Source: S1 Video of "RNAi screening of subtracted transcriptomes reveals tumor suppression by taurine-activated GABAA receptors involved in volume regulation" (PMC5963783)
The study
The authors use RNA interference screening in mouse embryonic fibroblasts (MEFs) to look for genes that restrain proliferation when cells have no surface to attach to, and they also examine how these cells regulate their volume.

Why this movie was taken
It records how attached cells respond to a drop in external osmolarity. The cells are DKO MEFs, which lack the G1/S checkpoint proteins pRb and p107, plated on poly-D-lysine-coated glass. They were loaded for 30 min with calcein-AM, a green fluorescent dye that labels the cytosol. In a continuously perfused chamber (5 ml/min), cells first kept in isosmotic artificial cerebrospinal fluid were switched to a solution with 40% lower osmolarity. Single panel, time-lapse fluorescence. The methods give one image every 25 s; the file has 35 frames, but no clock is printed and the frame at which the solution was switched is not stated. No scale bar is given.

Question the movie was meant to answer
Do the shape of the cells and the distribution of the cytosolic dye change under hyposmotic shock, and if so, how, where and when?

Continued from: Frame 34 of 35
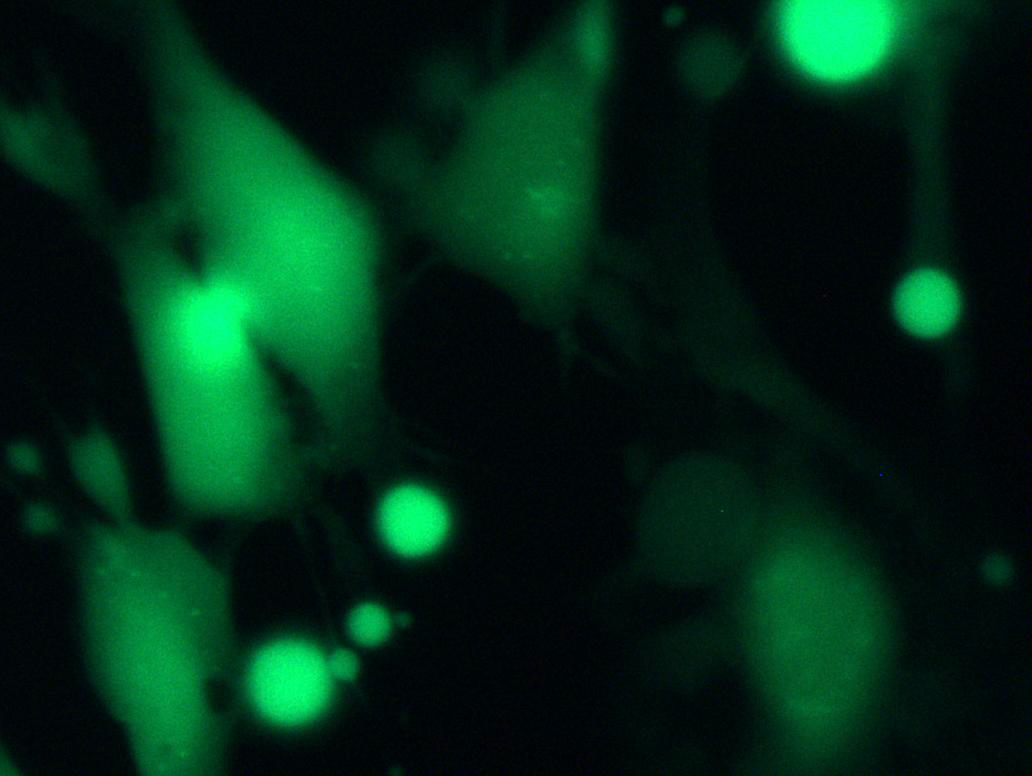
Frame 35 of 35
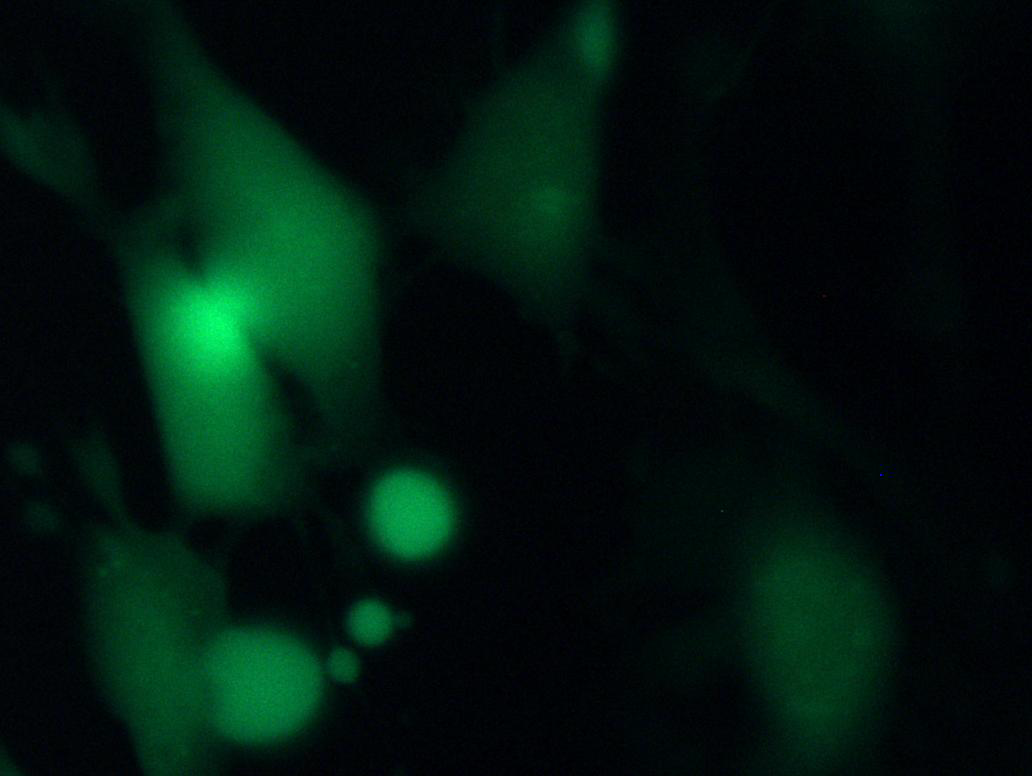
A fourth fibroblast loses its dye almost completely. The upper-right cell's body, the giant bleb beside it, its slender process and that process's bleb all go nearly dark in one interval, which suggests that they shared cytosol and emptied through a ruptured membrane.

The blebs below the left-hand cells still hold dye and expand abruptly: the larger and the nearest each roughly double in volume. Dilution could contribute to their dimming, but the left-hand pair and small blebs also lose about 35-45% with almost no growth, and even cell-free areas darken by about half. That field-wide drop fits an illumination or exposure change best, so I would not call the pair permeabilized. The lowest left-hand body falls further, by half or more, with puncta showing through. It is probably losing cytosol as well, either into the large bleb now pressed against it or across its membrane.

The movie ends without visible volume recovery. Under this shock, these cells push cytosol into blebs that mostly grow without retracting, and several cells then lose membrane integrity at different times.

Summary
These fibroblasts balance water entry against the solutes they hold inside, with the membrane anchored to an actomyosin cortex and to the substrate. At 25 s per frame, they stay steady for about 4 min. Cytosol then gathers slowly in the thin cell's upper process from about frame 11, and all bodies begin to dim at frame 15 (about 6 min), losing 7-17% by frame 21 while thin margins brighten. A small bud by the lower-right cell at frame 16 inflates into a smooth sphere by frame 21 (about 8 min). From frames 23-24 (about 9.5 min), thin processes and lamellae across the field push calcein-filled cytosol into blebs, including a giant one beside the upper-right cell body. Thick bodies keep their outlines, and blebs mostly grow or plateau without retracting.

Membranes then fail cell by cell. The lower-right and thin cells lose dye from about frame 28 (11 min), the brightest upper cell at frame 33 (13 min), and the upper-right cell with its blebs and process at frame 35 (14 min). Emptied bodies do not collapse. The left-hand cells end dimmer, but their large blebs still hold dye. No volume recovery is visible.

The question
Yes, both change. Shape changes mainly at the periphery: frames 16-21 show the first blebs and frames 23-26 the spread, while body outlines change little. Dye first shifts from bodies toward thin edges and blebs, then disappears from whole cells in frames 28-35, more than visible expansion can dilute it, so leakage is likely. The movie answers clearly how and where, but only partly when, because the solution switch is unmarked. The link to hyposmolarity rests on the protocol, but another movie of this study (S7) shows cells given the shock with L655703 over 66 frames with slow dimming and no such blebs or emptying. That makes phototoxicity alone less likely and suggests the response is not simply passive swelling. Unknown depth, possible focus or lamp drift and the field-wide dimming at frame 35 prevent exact volume measurement, and nothing here shows whether loss of pRb and p107 matters.

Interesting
1. Blebs grow for minutes without retracting. In CHO cells at 189 mosM, a 40% drop from 315, blebs retracted within 5 min [PMC7750460]. Sustained pressure may outrun cortex repair, or cortex may fail to reassemble. The observation is firm, the cause uncertain. In this study's S2, taurine-treated cells also form blebs and lose dye, so a shared signal or anion pathway is possible. Test: image LifeAct and myosin with a membrane marker during the shock, with and without the blocker, then restore isosmotic solution and look for retraction.

2. Dye loss has different speeds: gradual over minutes in the lower-right cell, nearly complete within one interval at the upper right. Small pores versus open rupture could explain this, as could differing compartment size. Confidence is moderate. Test: image faster with propidium iodide and dextrans of several sizes, adding osmotic protectants and low-light controls.

3. The bleb right of the lower-right cell jumped against it between frames 26 and 27, stopped growing, stayed bright while that cell faded, then vanished between frames 33 and 34. It may have torn off and resealed, which could isolate damage, or belonged to another cell. Confidence is low. Test: photobleach the bleb to check its connection, and use a membrane dye to separate bursting from detachment.

